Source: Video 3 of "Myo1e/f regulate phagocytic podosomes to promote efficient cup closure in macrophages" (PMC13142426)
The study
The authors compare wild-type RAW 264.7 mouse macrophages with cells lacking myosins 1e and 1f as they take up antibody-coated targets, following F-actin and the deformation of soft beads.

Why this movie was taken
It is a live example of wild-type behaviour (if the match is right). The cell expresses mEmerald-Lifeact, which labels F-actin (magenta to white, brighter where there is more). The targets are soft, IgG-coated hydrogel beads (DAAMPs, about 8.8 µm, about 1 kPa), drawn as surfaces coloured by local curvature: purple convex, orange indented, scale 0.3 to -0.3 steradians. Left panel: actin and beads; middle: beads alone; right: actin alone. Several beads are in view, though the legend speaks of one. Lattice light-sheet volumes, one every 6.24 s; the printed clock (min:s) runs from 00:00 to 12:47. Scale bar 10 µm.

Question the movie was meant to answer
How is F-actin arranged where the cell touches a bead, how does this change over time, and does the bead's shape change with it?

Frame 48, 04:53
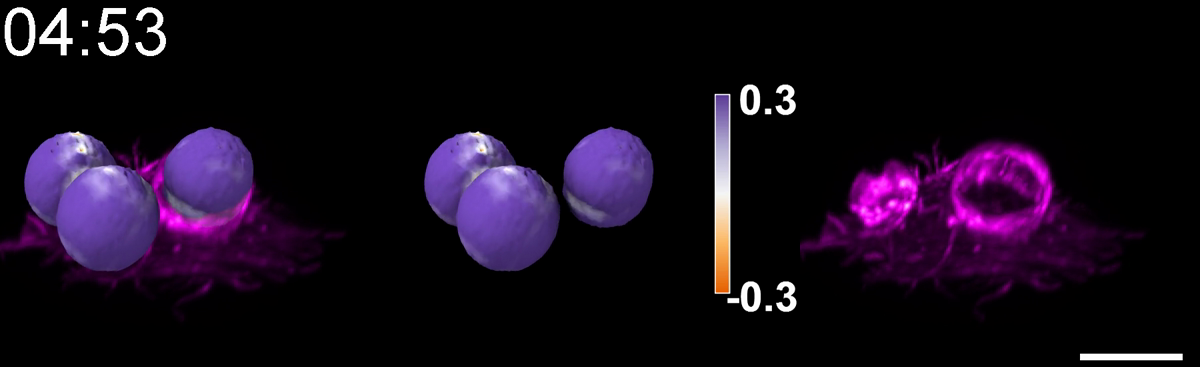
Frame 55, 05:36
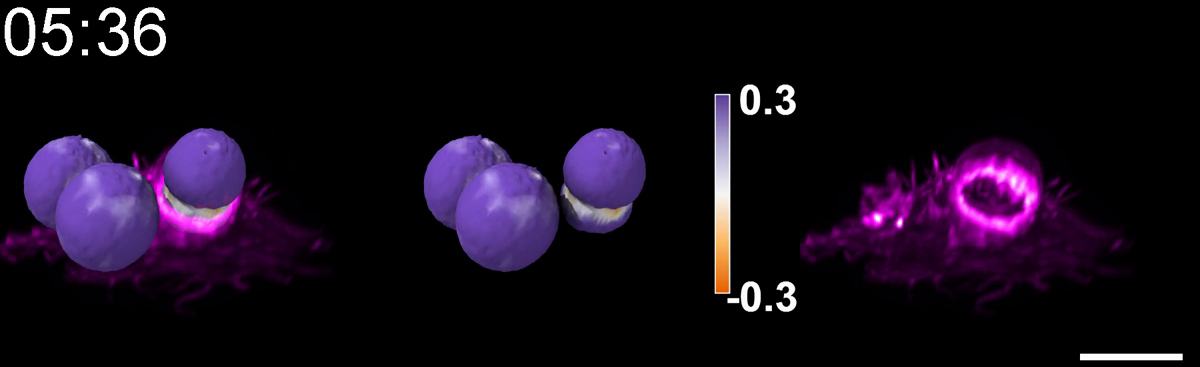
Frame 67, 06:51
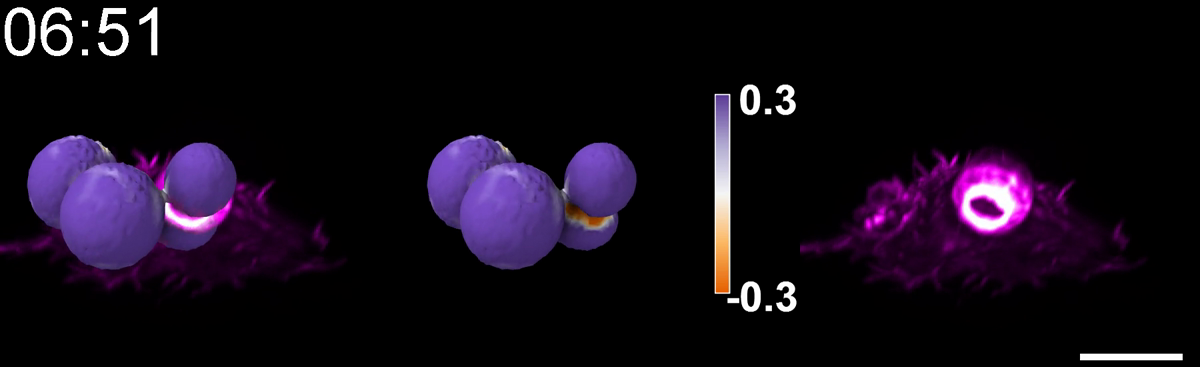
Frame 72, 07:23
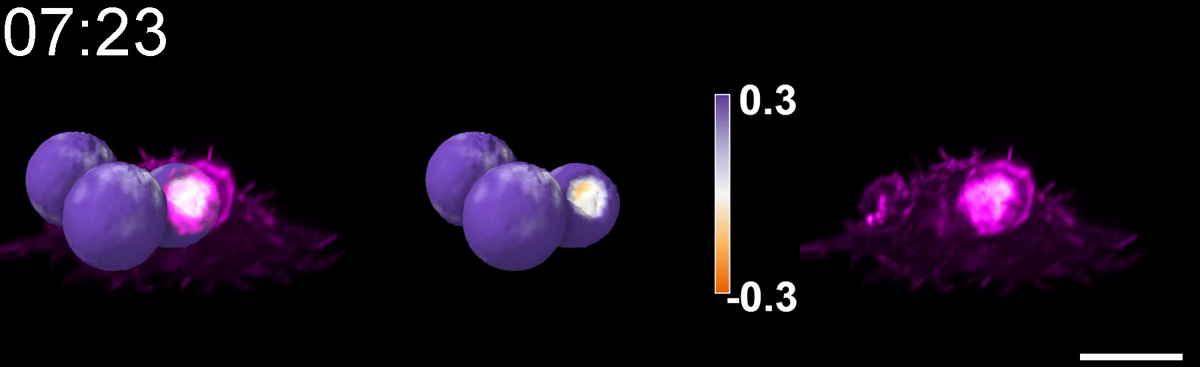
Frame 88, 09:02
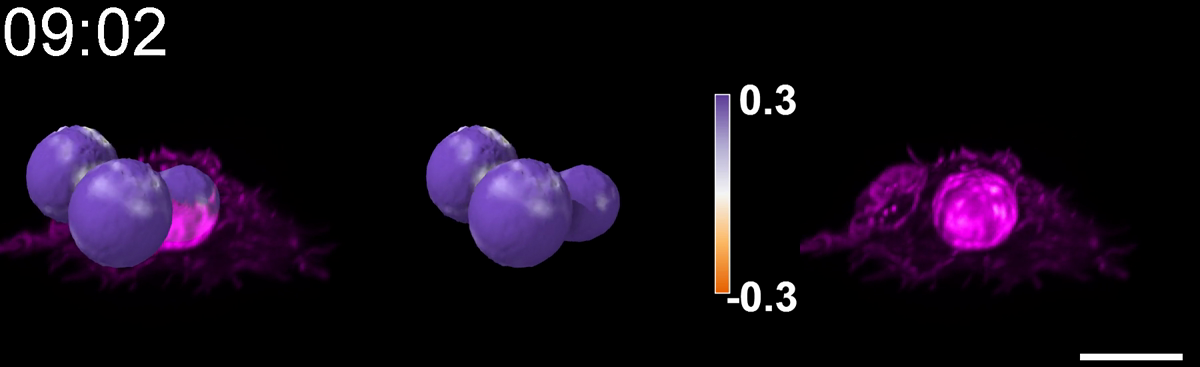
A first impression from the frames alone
Outer lobe passes through the actin belt in a sudden jump, and actin then fills the opening. Frames: at 06:51 a dense Lifeact belt holds the bead as a dumbbell with a strongly concave waist. My notes place two lobes at 07:04 and only a small nub inside the ring at 07:10. By 07:23 the opening is filled above a weakly concave patch. Established: similar 'popping' of soft beads is described in RAW cells (PMC8585483). Inference: constriction slowed, then the gel crossed an elastic instability, so the target's elasticity may have finished the uptake. Slippage of the belt over the outer lobe, or fast active pulling, would also fit.

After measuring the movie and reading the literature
Squeezed soft bead pops into the cell
In one filmed event a macrophage slowly pinches a soft bead into a dumbbell, then the part still outside slips through the actin ring within about six seconds, a "popping" step already published for this cell type and this kind of bead.

What was not tested comes first: nothing here measures force, myosin or elasticity, and one volume every 6.24 s cannot show how the bead moved during its jump. The cause is therefore inferred.

What is seen is one event in one wild-type cell (by file match). An actin ring squeezes the lone bead into a dumbbell. Its outer edge creeps inward at about 1.2 px per frame, then moves 25 px, about 2.5 um, between 07:04 and 07:10. No other step exceeds 5 px, neighbouring beads stay put and no frames are duplicated. The first reader's frame 67 is still the dumbbell; the jump is frames 69-70.

The ring's opening shrinks until frame 66, then stays flat through frame 70, after the lobe has passed, at all five thresholds. It is shut by frame 72. The actin that "fills the opening" is the ring collapsing into a brief cap: display signal falls, and near-white pixels drop from 944 to 14 in two frames before a short rebound to 479.

Elastic popping explains this best, at about 70%. Movie 4, double knockout by Fig. S3, helps: twice the dumbbell rounds up outward, mostly within one frame, which pulling by that cell would not produce. Other counts go against a general claim. Movie 1's inward step is smaller and its ring narrows throughout; movie 2 relaxes over about three frames; movie 4's final uptake has no jump. A strong inward pop is thus 1 of 3 completed uptakes. A burst of contraction, or the belt sliding over the lobe, remains possible. The bead's apparent radius falls from 51 to 42 px afterwards and I could not measure lobe volumes; loss of the lobe is still unlikely, because a nub remains in the ring and Fig. S2C shows the bead nearly as large as its neighbours. The nub also means that the ring had to close afterwards, so elasticity alone did not finish uptake.

The source paper prints this event in Fig. S2 at 06:20, 07:16 and 08:06, marking ring and cap; the jump falls between those times and I found no mention of it. Figs 3, 4, 5 and S3 do not show it either. The eLife paper PMC8585483 does describe it, with the same cells, reporter and bead type: dumbbell, sudden completion of engulfment, a displacement plot, elastic recoil, stiffness dependence and a lagging actin ring. The finding is sound but known; only the stalled opening, seen once, is left.

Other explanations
1. Active fast pulling or a burst of ring contraction: about 15%. Against: aperture flat in frames 66-70, shut only later. For: movie 1's inward step comes with narrowing; a burst within 6 s is invisible; projection is oblique.
2. Belt slides forward over the outer lobe: about 12% as the main cause. For: ring centroid rises 14 px; the source describes rings sliding back in Fig. S3. Slip and recoil are coupled and cannot be separated here.
3. Outer lobe torn off: about 2%. For: apparent radius drops from 51 to 42 px; and small pieces could be hidden, since surface-dust filtering was applied to Fig. S2 and associated videos. Against: the lobe was not small, a nub stays inside the ring, the bead rounds up, and Fig. S2C shows it nearly as large as its neighbours at 07:16 and 08:06 (by eye). The source says beads self-heal after biting.
4. Rendering fault, as in frames 5 and 47: under 1%. The change is lasting, present in both channels and in the second view of Fig. S2.

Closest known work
PMC8585483 (opened; eLife 2021): essentially the same. RAW macrophages, mEmerald-Lifeact, lattice light-sheet, IgG-coated 9 um 1.4 kPa DAAMPs; gradual dumbbell, then sudden release (Video 8) or "sudden completion of engulfment" (Video 9; Fig. 6 supplement 1 plots displacement, sphericity, diameter); "likely purely mechanical, representing an elastic recoil"; popping about 24% of events at 1.4 kPa, about 1% at 6.5 kPa; "Concentrated F-actin ring appears to lag behind this event". Fig. 7b: net ring force points inward after 50% engulfment. Left as new here: only an aperture plateau before the pop, in one event.
PMC13142426 (opened): source; prints this event without the jump.
PMC12869388 / PMC12873970 (not opened; search openings only): simulations of biting versus engulfment of soft targets.

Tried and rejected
Volume conservation by circle fits: unstable (summed volume 0.8-3 times V0); no claim made, and the post-event apparent shrinkage is left unexplained (depth, perspective or surface threshold). Camera move, splice, duplicates: excluded. Net actin accumulation in the opening: rejected, display signal falls. Plateau as a threshold effect: rejected at five thresholds. A general "inward pop in WT uptake": not supported, movie 1 is weaker. Inward pop in movie 4's final uptake: looked for, not found.

